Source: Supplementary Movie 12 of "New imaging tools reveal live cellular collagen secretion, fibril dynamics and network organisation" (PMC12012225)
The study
The authors tag the type I collagen chain Col1α2 with the bright, photostable fluorescent protein mNeonGreen (mNG-Col1α2), express it in cultured human cells, and use several kinds of light microscopy to follow collagen inside cells and the fibrils deposited outside them.

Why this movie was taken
It belongs to the super-resolution (3D-SIM) imaging of fibrils deposited by Saos-2 human osteosarcoma cells, which also make their own untagged type I collagen. Cells were transfected with mNG-Col1α2 and cultured with ascorbic acid for 48 h on fibronectin-coated glass. Here deposited fibril material is exposed to continuous laser light (488 nm excitation). Single panel, greyscale; white is mNG-Col1α2 signal, and untagged collagen is not visible. The stated rate is 10 frames per minute; the file has 4 frames, and whether these are consecutive acquisitions is not stated. No clock or scale bar is printed; the scale of this file is not given.

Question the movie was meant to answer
How does the mNG-Col1α2 signal along a fibril behave during continuous laser exposure?

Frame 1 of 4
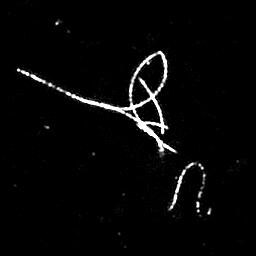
These are collagen fibrils that Saos-2 cells have laid down outside themselves. In cells generally, two α1(I) chains and one α2(I) chain fold into a triple helix, with ascorbate supporting the prolyl hydroxylation that stabilises it. After secretion, the propeptides are cleaved and the molecules pack side by side in a staggered array to form a fibril. Because these cells also make untagged collagen, each fibril is probably a copolymer, and mNG-Col1α2 reports only the tagged share.

The fibrils are long, smoothly curved and flexible enough to close into a loop. Several run together as a thicker, nearly continuous strand that splits at a fork, which suggests lateral association, although some of the contacts may be simple crossings. The thinner stretches look beaded, most clearly in the separate hairpin-shaped fibril, where one arm breaks into spots. Tagged molecules are probably sparse there, with untagged collagen bridging the gaps, but real breaks, a fibril leaving the focal plane or SIM reconstruction could also produce them. The scattered dots may be small deposits or secreted aggregates.

Continuous 488 nm light will test whether mNeonGreen bleaches evenly along the fibrils or unevenly. For now the signal is strong and the thick strands look saturated, so early losses there could be hidden.

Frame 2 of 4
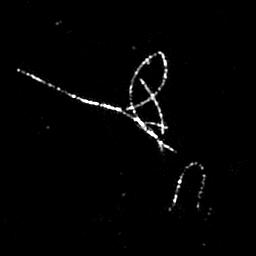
The mNeonGreen tags are probably photobleaching while the collagen itself stays put. The loop, crossings and hairpin keep their positions and shapes as the visible signal falls by about two fifths, which argues against the fibrils breaking, retracting or being digested. Photobleaching destroys excited chromophores, although mNeonGreen can also switch into dark states (PMC6031688), so some of the loss could be temporary. No new tagged collagen visibly replaces it on the fibrils.

The loss exposes uneven labelling. The loop, nearly continuous before, is now a string of beads, the hairpin has lost about half its visible signal, and the outer half of the long strand has begun to break into beads too. The strand near and below the fork and the crossing on the loop stay bright, as expected where several fibrils pool their tags, although saturation hides part of the loss there. Beads probably mark stretches that began with more tagged chains or kept more by chance, but noisier SIM reconstruction at low signal can exaggerate them.

Below the fork, where the loop's left arm joins, the thick strand now partly resolves into side-by-side strands, supporting lateral association. The new dark gap where the loop met the strand need not be a physical break.

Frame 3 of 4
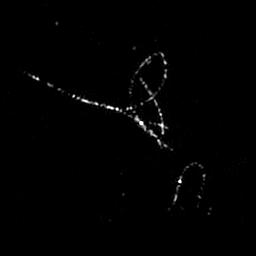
The mNeonGreen tags keep failing along all the fibrils, and the visible signal has roughly halved again. The thick strand, already beading along its outer half, now breaks into beads and short segments along its length. If each tag has a similar chance of bleaching, sparsely tagged stretches should drop below detection first. That fits the loop, which loses about two thirds of its visible signal and disappears in places near the fork, while the long strand and the strand below the fork lose about half. One hairpin bead, probably a dense cluster of tagged chains, stays bright.

The long strand looks shorter, mostly at its free outer end, where about a tenth of the stretch leading to the fork has gone dark; its other end barely changes and its interior landmarks have not moved. Collagen fibrils regrown in the test tube have tapered tips (PMC2887488), which would leave fewer tags there. But this tip still carried a bright bead in the previous frame, brighter than the stretch behind it, so a thin end does not fully explain the loss. A small cluster of tags bleaching or going dark together is probable, and local digestion or lifting of the tip cannot be excluded. Simultaneous dimming across separate fibrils still favours bleaching overall.

The loop's crossing is no longer clearly brighter than its arms, so its earlier brightness was weak evidence for pooled tags. With few tags left, chance survival and SIM reconstruction probably shape the beading more.

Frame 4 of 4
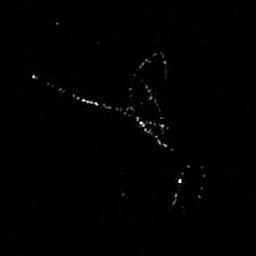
The mNeonGreen tags continue to be lost, probably by photobleaching, leaving a sparse row of survivors along fibrils that seem not to have moved. The loss stays uneven. The loop's right arm falls to about a third of its visible signal, its lower arm has nearly vanished and the fibril running through the loop has dimmed, whereas the short side branch, no brighter than that fibril one frame earlier, keeps about two thirds. A bead still marks the crossing on the loop although the loop's own arms have faded on both sides of it. The hairpin has lost most of its bend. The remaining beads still trace the earlier paths, so the gaps more likely mark collagen without detectable tags than cut fibrils.

The hairpin's bright bead, a segment of the long strand and a spot below the fork persist, consistent with local clusters rich in tagged chains. About one bead in eight has become brighter: one on the side branch has nearly doubled, and others on the long strand, including its outer end, have gained. Isolated gains within a general loss are weak evidence for newly added collagen. Tags returning from a dark state are probable, since mNeonGreen can photoswitch (PMC6031688), but noisy SIM reconstruction could do the same. The small ring at the fork is probably the remnant of its diverging strands.

Fading signal can therefore make an unbroken fibril look fragmented, so beads here are a poor guide to collagen's own continuity.

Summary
Saos-2 cells deposited these fibrils before the movie began. In cells generally, Col1α2 joins two α1(I) chains in a triple helix, and the secreted, trimmed molecules pack into fibrils. Here mNG-Col1α2 probably copolymerised with the cells' untagged collagen, so the signal maps only tagged chains whose fluorophores still work.

If the four frames are consecutive at 10 per minute, they fall at about 0, 6, 12 and 18 s, but the true spacing is unknown. In frame 1 the fibrils form bright strands, a loop and a partly beaded hairpin. By frame 2 the loop and the outer half of the long strand are beaded and the hairpin is dimmer. By frame 3 the whole long strand has broken into segments, its outer tip has gone dark and the loop is fading fastest. By frame 4 sparse beads and a few bright clusters remain, and some beads have become brighter. The fibril paths hardly move, so the tags probably bleached while the collagen stayed in place. No convincing new deposition or digestion is visible; the long strand's apparent shortening is more likely lost signal than retraction.

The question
The mNG-Col1α2 signal falls progressively and unevenly along each fibril. The visible total drops to about 58, 27 and 17% of its starting value in frames 2, 3 and 4. Continuous lines become beads (frames 1 to 2), then separated spots (frames 3 to 4), while a few spots persist. Separate fibrils dim together without changing shape, which fits photobleaching better than fibril breakdown.

The movie answers the question partly. The direction and patchiness of the loss are clear across all four frames. The patchiness is not only saturation: between frames 3 and 4, when little is saturated, the side branch keeps about two thirds of its signal and the similarly bright fibril through the loop keeps less than two fifths. The rate is not clear, because the timing is uncertain, saturation hides early loss, and the black background may swallow the dimmest collagen. The authors' legend attributes the uneven bleaching to the number and distribution of tagged proteins, but these frames cannot separate uneven tag density from chance survival, blinking or SIM reconstruction noise, and there is no unexposed region for comparison.

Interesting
1. Some bright sites recur: the hairpin bead stays at the top of the display range in every frame and stands out from frame 2, and a segment of the long strand also persists. They may be stretches rich in tagged chains, perhaps added in bursts. Moderately confident that the sites are real, less so of the cause. Staining total collagen and counting bleaching steps would test it.

2. Loss is not strictly one-way. About one unsaturated bead in eight brightens between frames 3 and 4, and the long strand's bright tip bead disappears in one step between frames 2 and 3. mNeonGreen can switch into dark states (PMC6031688), so part of the loss may be reversible. Low to moderate confidence, since SIM noise could do this. A dark pause followed by re-imaging would show whether signal returns.

3. The thick strand resolves into side-by-side strands in frame 2 and ends in a fork, suggesting that thinner fibrils associate laterally or that one splits. Low to moderate confidence, since overlap could look similar. The legend of the authors' Movie 15 reports both splitting and bundling. Electron microscopy of the same fibrils would distinguish them here.

4. The fibrils hold a tight loop and a hairpin until frame 3, and their beads still trace them in frame 4. They may be thin and flexible, or bent by cells and then pinned to the fibronectin-coated glass. In another of the paper's movies a curved fibril straightens into angular segments, so fibrils can be reshaped after deposition. Confident of the shapes, but the cause is a guess. Atomic force microscopy could measure stiffness, and blocking myosin during deposition would test for cell pulling.

